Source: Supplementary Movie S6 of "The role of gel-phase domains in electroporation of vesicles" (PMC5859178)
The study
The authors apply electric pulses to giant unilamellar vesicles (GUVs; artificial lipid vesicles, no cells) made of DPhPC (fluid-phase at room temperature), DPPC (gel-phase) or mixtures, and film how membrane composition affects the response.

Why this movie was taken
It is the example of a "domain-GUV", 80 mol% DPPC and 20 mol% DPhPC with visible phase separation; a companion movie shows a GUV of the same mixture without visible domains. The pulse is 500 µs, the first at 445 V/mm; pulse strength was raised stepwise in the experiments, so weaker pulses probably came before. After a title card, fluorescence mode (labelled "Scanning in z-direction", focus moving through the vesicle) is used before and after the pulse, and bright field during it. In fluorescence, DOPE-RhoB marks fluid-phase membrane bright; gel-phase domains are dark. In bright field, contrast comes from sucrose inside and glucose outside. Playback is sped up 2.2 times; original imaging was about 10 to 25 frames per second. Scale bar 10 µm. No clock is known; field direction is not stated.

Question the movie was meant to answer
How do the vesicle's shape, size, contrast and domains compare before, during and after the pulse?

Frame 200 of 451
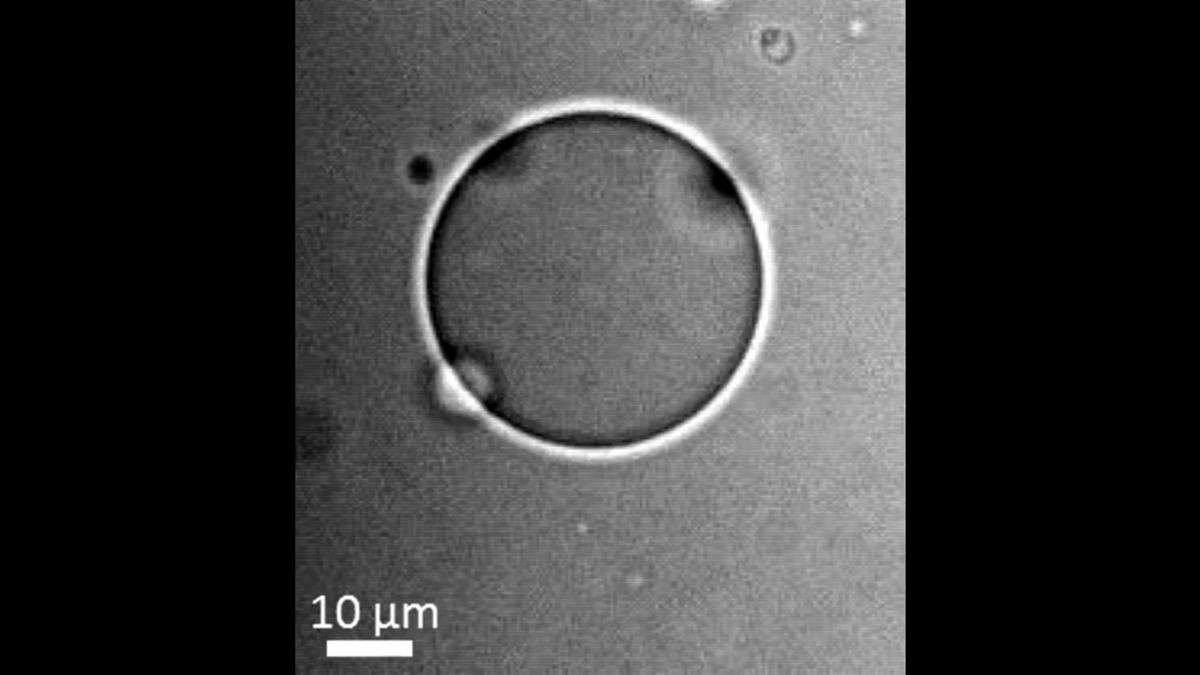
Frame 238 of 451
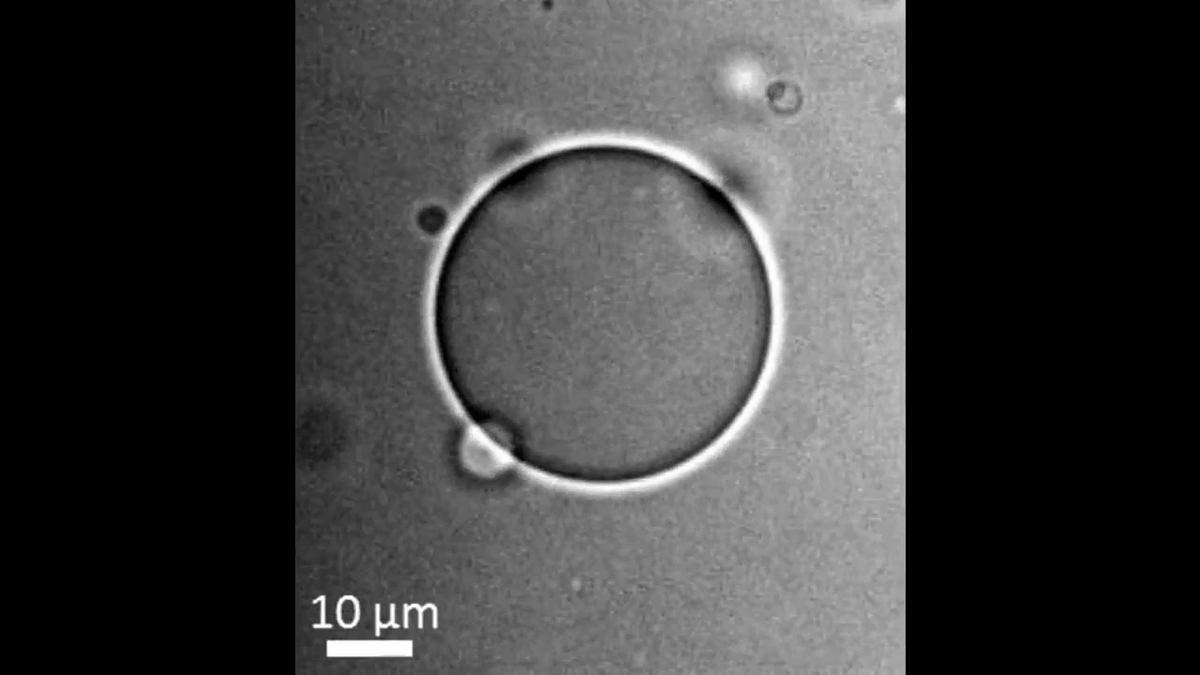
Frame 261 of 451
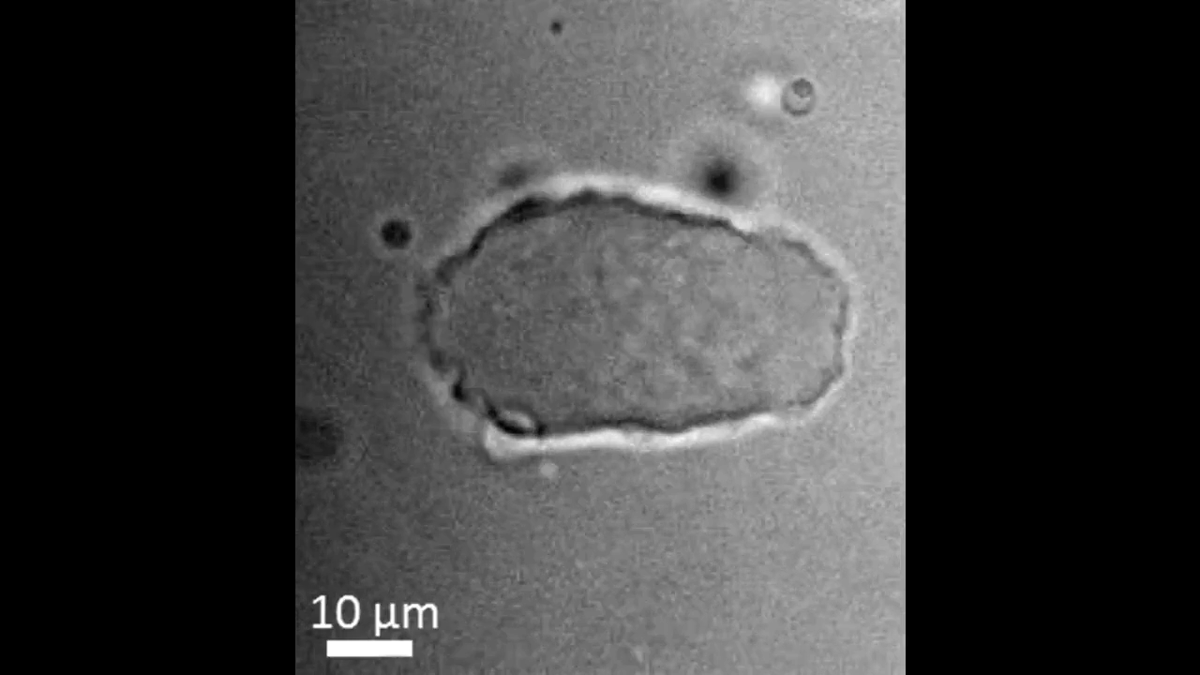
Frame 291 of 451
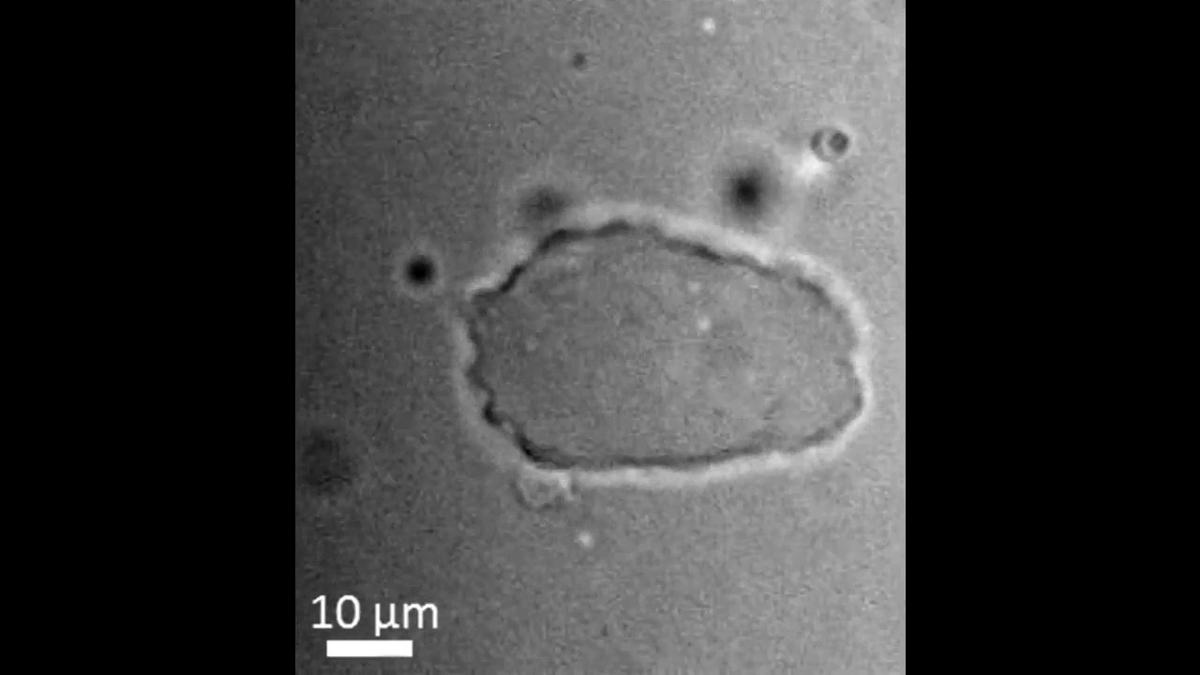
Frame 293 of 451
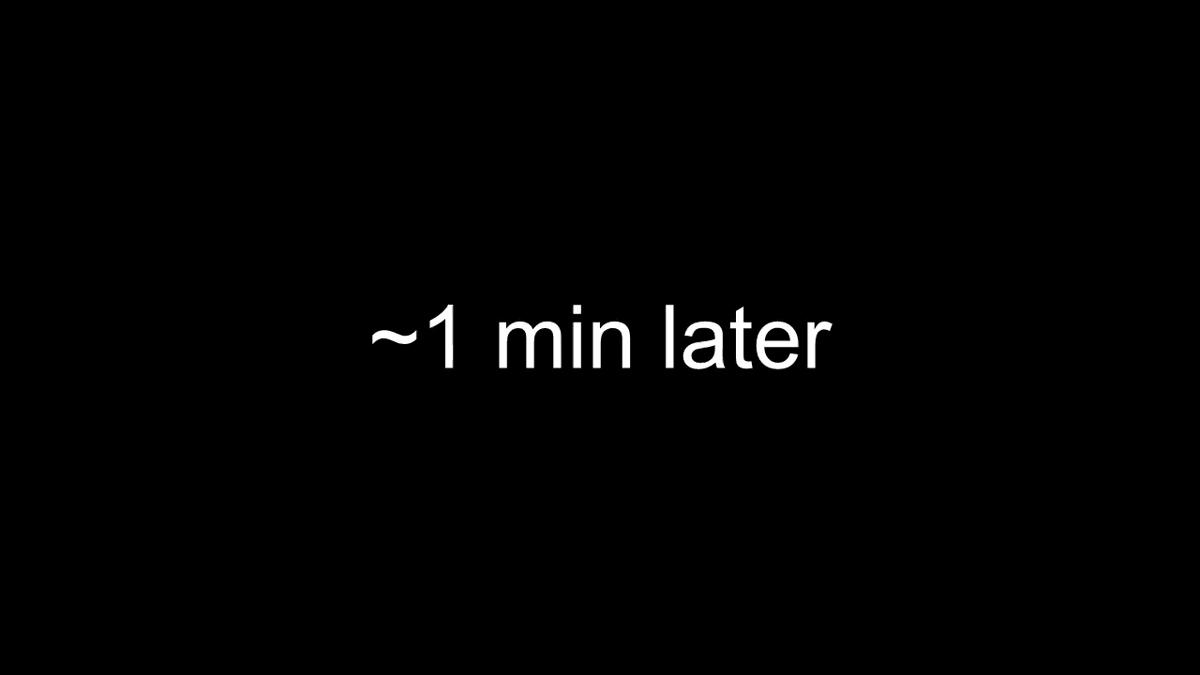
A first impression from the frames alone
The two electrode-facing poles respond differently from the first pulse exposure. Seen: in the held pulse frame the positive-facing end is scalloped, granular and ragged, while the negative-facing end is a thin, smooth, faint arc. Established: a bilayer vesicle has no resting potential, so a uniform field should charge both poles equally in magnitude. Inference: something breaks the symmetry, such as uneven gel cover, a lipid body attached near the positive-facing side, field-driven movement of lipids, or polarity-dependent flow. This strengthens the earlier polarity idea because the asymmetry is already present at the pulse, not only after the gap.

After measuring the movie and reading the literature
Vesicle's two electrode-facing ends look different under pulse
In the one camera exposure that caught the electric pulse, the end of one mixed-lipid vesicle facing the positive electrode is dark and crumpled while the other end fades to a faint line, but the other end crumples too within later frames and why they differ was not tested.

What was not tested comes first: polarity is never reversed in these movies (+ is always on the left), gel domains cannot be mapped onto the poles, and only one domain vesicle is available. So cause and mechanism are open.

What is seen, in 1 of 1 domain vesicle and one camera exposure (frames 240-260 are a single held image): before the pulse both ends are as smooth as a synthetic smooth line. In the pulse exposure, leaving out the neighbouring lipid body, the + contour deviates by 0.36-0.38 um rms and the - contour by 0.29 um. The second is an upper bound because the line is so faint, so 'smooth' is not established. Scallops near + persist into 261-262. By 268-291 the - end is rough as well (2.3-2.8 px against 2.9-3.5). Edge depth differs more: + 37-43% of background, - 11-12%. But the ends already differed 1.6-fold before the pulse. Scaled to that, + keeps 41-47% and - 20-22%; next camera frame 37% and 32%.

Other movies: the crumpled + end repeats in 0 of 5. Stronger fading at - repeats in 2 of 2 other mixed-lipid vesicles: S4 (- 141 to 60, + unchanged, later recovering) and S5 (- 99 to 50, + 124 to 90; wide spread, no recovery by frame 220, pores labelled at both poles). Gel-only vesicles do not settle it: S2 fades at + first but moves, fades elsewhere too and reverses by frame 80; S3 has its crack labelled at +.

Best reading: the faint - end is probably a short-lived pore or leak (55%), inferred from resemblance, with no gap resolved. The crumpled + end is more likely buckling set by local features, such as lipid bodies seen on that side beforehand, than by polarity (60% to 20%). Blur and uneven illumination remain possible contributors.

The source text does not compare this vesicle's poles, and Fig. 6 omits its pulse frame. It reports pores on both sides and buckling at gel domains. Fig. 3 shows side-dependent lipid structures in fluid vesicles; Fig. S1 is mixed, with structures boxed on the anode side in A and B and the cathode side in C and D. Figs 1, 2, 4 and S2 were read only as captions. The nearest opened paper besides the source is PMC5910485, pole-dependent dye uptake in cells. A 2001 report of asymmetric pores in DOPC vesicles is recalled, not read; if right, a pure bilayer need not respond symmetrically.

Verdict: a real but modest asymmetry in one vesicle; probably a new case of a known kind. Reversing polarity on a domain-mapped vesicle would decide.

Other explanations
A. Illumination or optics (15%). For: edge depth was 1.6 times greater at + before the pulse. Against: the ratio doubles in the pulse exposure and falls back to 1.9; scallops persist across exposures.
B. Motion blur at the - tip (25% contributing). For: exposure probably tens of ms (inference from 10-25 frames per second). Against: from 240 to 261 the + tip retracts about 61 px and the - tip about 25 px. Movement inside the exposure is not measurable.
C. Lipid bodies or gel patch, whatever the polarity (60% for the crumpling). For and against as above; domains cannot be assigned to poles because the vesicle drifted and may have turned after the z-scans.
D. Intrinsic anode/cathode difference (20% for the crumpling). For: Fig. 3B,C (cathode left, anode right) shows material inside the anode side and, in C, outside the cathode side; Fig. S1A has a field arrow pointing left and its boxed tubules on the right, the anode side. Against: in Fig. S1C and D, with the same arrow, the boxed tubules and buckling are on the left side; S5 pores at both poles; text says pores occur on both sides; S3 crack at + but folds labelled toward -; S2 inconsistent (frame 75: + 8, - 39; frame 80: + 15, - 10; top and bottom also fell, 55 to 18 and 56 to 17).
E. Electro-osmotic or electrophoretic shift: midpoint moves about 12 px (1.5 um) toward - at the pulse and about 18 px more by 261. Seen; link to crumpling untested.

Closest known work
Nearest opened: PMC5859178 (source). Same vesicle and movie set; buckling at gel domains, pores at both poles, side-dependent lipid structures in Fig. 3 and S1. Left as new: only the measured pole-to-pole comparison in the pulse exposure of this one vesicle.
PMC5910485 (opened, passages): living U-937 cells; after 220 us pulses YO-PRO-1 and propidium entry is cathode-dominant and calcein symmetric; nanosecond pulses anode-dominant. Same: pole-dependent response. Differs: cells with a resting potential, dye transport not shape.
PMC8588460 (abstract opening seen, not opened): asymmetric polar calcium uptake in cells, direction inconsistent between reports.
PMC10497157 (abstract opening seen, not opened): membrane potential and GUV electroporation.
Leads from memory, NOT read: Tekle et al. 2001, 'Asymmetric pore distribution and loss of membrane lipid in electroporated DOPC vesicles' (id tried not in the open collection; not returned by search); Portet et al. 2009, cited by the source (not found). If recalled correctly, pole asymmetry in pure bilayer vesicles is already known.

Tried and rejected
Whole-end roughness: rejected for 240-260 (trace at crop edge, lipid body in the left window); replaced by pole windows with a smooth-line control. Counting 240-260 as repeats: rejected. 'Granular' as membrane texture: not separated from noise. Mapping gel domains to poles: not possible. Reversal in gel-only vesicles: dropped (S2 by frame 80 is + 15, - 10; S2 top and bottom also fade). Fig. S1 as support for anode-side structures: withdrawn as a general point, since S1C and D are boxed on the opposite side from S1A and B. Top/bottom control sectors: S5 stays 107-114 in the pulse exposure, so its fading is confined to the poles; by 220 top and bottom also fall (81, 75). S4 top is 146+-21 in the pulse against 130, and S4 bottom is unstable without a pulse (197, 99), so S4 controls are weak. Sector measurements use hand-set centres.

